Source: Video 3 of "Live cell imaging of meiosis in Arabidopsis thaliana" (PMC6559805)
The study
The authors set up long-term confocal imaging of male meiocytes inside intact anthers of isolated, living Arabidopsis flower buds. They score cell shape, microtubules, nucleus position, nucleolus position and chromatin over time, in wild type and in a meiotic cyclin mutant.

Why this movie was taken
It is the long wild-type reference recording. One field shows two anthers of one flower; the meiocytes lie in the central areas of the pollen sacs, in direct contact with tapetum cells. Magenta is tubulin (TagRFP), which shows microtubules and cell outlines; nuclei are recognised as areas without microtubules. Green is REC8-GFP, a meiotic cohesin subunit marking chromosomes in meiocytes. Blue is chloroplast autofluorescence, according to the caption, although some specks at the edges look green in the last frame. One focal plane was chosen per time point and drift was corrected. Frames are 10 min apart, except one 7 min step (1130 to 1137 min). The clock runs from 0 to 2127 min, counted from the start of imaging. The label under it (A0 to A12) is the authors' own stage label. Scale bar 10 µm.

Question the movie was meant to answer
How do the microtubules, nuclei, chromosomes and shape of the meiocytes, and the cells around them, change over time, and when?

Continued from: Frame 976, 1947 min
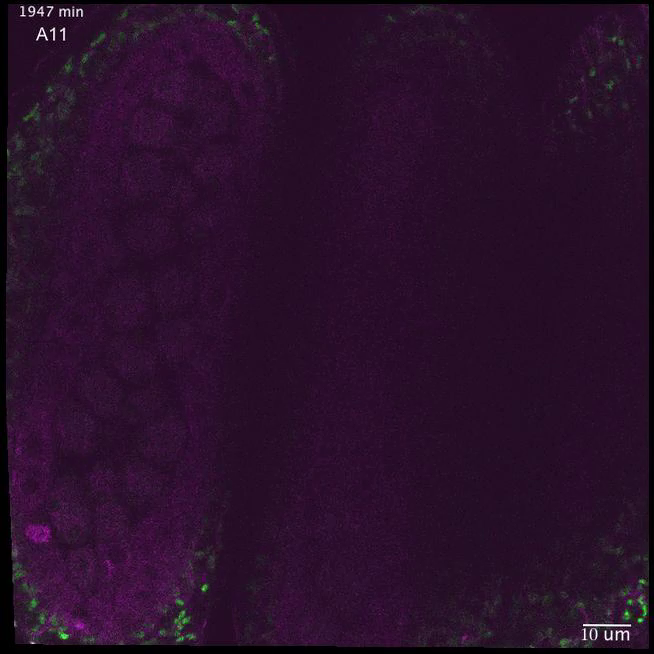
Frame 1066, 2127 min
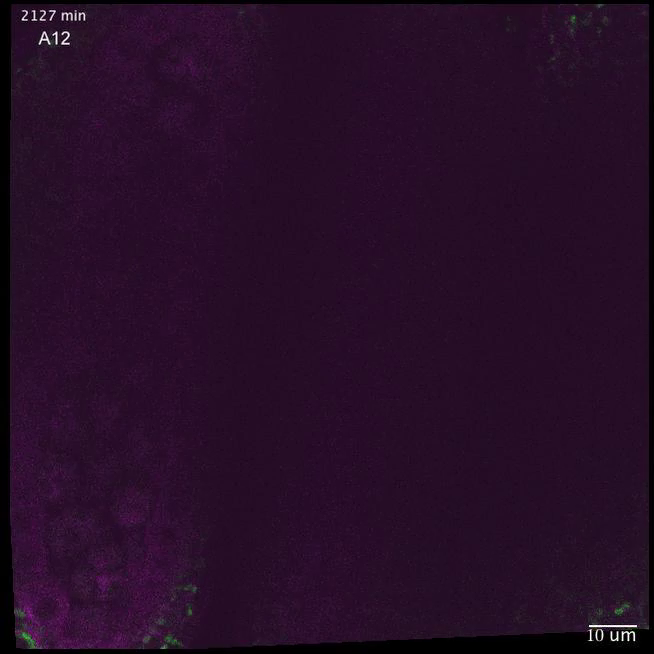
The first anther's meiocytes have probably gone from finished nuclear division to forming four-spore tetrads. Until about 2000 min they hold a slow post-division state, with diffuse tubulin, no returning spindles and dark, probably callose-filled gaps around each cell. In wild-type Arabidopsis, a radial microtubule array around each of the four nuclei then sets where the walls form (PMC3084865); single arrays are not resolved here. From about 2007 to 2097 min a few of the best-sectioned cells look banded, lobed or constricted, perhaps as cytokinesis begins. By 2107 to 2127 min (label A12 at the end) smaller rounded profiles sit in the sac near the base and, more faintly, at the upper end. They fit spores being partitioned. However, the section also shifted at 2107 min and tubulin is very dim, so neither new walls nor four spores per cell can be counted.

The tapetum still produces isolated late divisions. The flank body dwindles to a remnant by 1977 min. A compact, intense, spindle-like body appears near the base at 1957 min, peaks at 1977 min, shrinks by 1997 min and is gone at 2007 min. Such brevity supports mitosis, probably in tapetum. Dark, interphase-like nuclei then show there. The second anther is now unreadable.

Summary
Male meiocytes advance nearly in step inside a dividing, nutritive tapetum. Until about 420 min they stay outwardly quiet, with even tubulin and central nucleoli. REC8 then rises to a peak near 720 min, probably in G2 and early leptotene. Nucleoli shift to the nuclear edge between 590 and 670 min, and REC8 later turns grainy and thread-like, consistent with chromosome axes forming. Faint tubulin crescents appear at 830 to 900 min, are plain by 940 to 1000 min, spread around the nucleus by 1407 min and close into cages by about 1500 min, as the cells round up. Tapetal cells divide in a wave at 1010 to 1100 min in the first anther and 1050 to about 1190 min in the second. First-division spindles replace the cages at 1717 to 1727 min and last to 1767 min; small interkinesis rings show at 1807 to 1817 min and second-division spindles at 1827 to 1867 min. By 2107 to 2127 min smaller profiles suggest tetrads. From the REC8 rise to the first spindles takes about 21 hours, but both divisions take under three. The second anther divides about 50 min later.

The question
The movie answers most of this. The order in the first anther is clear: REC8 rises (from 420 to 480 min), nucleoli move (590 to 670 min), microtubules polarise (830 to 1000 min), the tapetum divides (1010 to 1100 min), microtubules enclose the nucleus (closed by 1500 min), and two rounds of spindles follow (1727 to 1767 and 1827 to 1867 min). Dark gaps between rounding meiocytes widen after about 1407 min. Changes in nuclear position within a cell are poorly resolved, because cell borders are faint and the section shifts. REC8 leaves the spindles at 1757 to 1767 min, which fits anaphase I, but the signal is weak. Synapsis and tetrad walls cannot be read. The second anther can be followed to its second-division spindles (1877 to 1907 min) but not to tetrads.

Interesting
1. Tapetal mitosis travels along each anther, round the sac in the first and from upper end to base at about 50 µm per hour in the second. A travelling or graded cue could coordinate nurse cells with prophase. I am fairly sure of the wave, not of the cue. Track tapetal nuclei in full stacks with a mitotic cyclin reporter, in wild type and after disrupting plasmodesmata in the tapetum.

2. Nucleoli move some four hours before tubulin crescents are visible. Nucleolar displacement may therefore not need a dense perinuclear microtubule array, although elsewhere it needs the nuclear-envelope proteins SUN1 and SUN2 (PMC11252379). The order is fairly secure, but independence is a guess, since sparse microtubules could be missed. Apply oryzalin before 590 min and image with brighter tubulin, nucleolar and nuclear-envelope markers.

3. Isolated tubulin-rich bodies appear outside the meiocytes long after the wave. Most are brief, at 1787 to 1817, 1937 to 1967 and 1957 to 1997 min, and are probably mitoses that could add nuclei or adjust ploidy. One near the first anther's base lasts from about 1377 to 1517 min, so it may be a stalled division. I am moderately sure of the brief ones, unsure of the cell type. Image a tapetum-specific nuclear marker with a chromatin label and measure mitotic duration, nuclear number and DNA content.

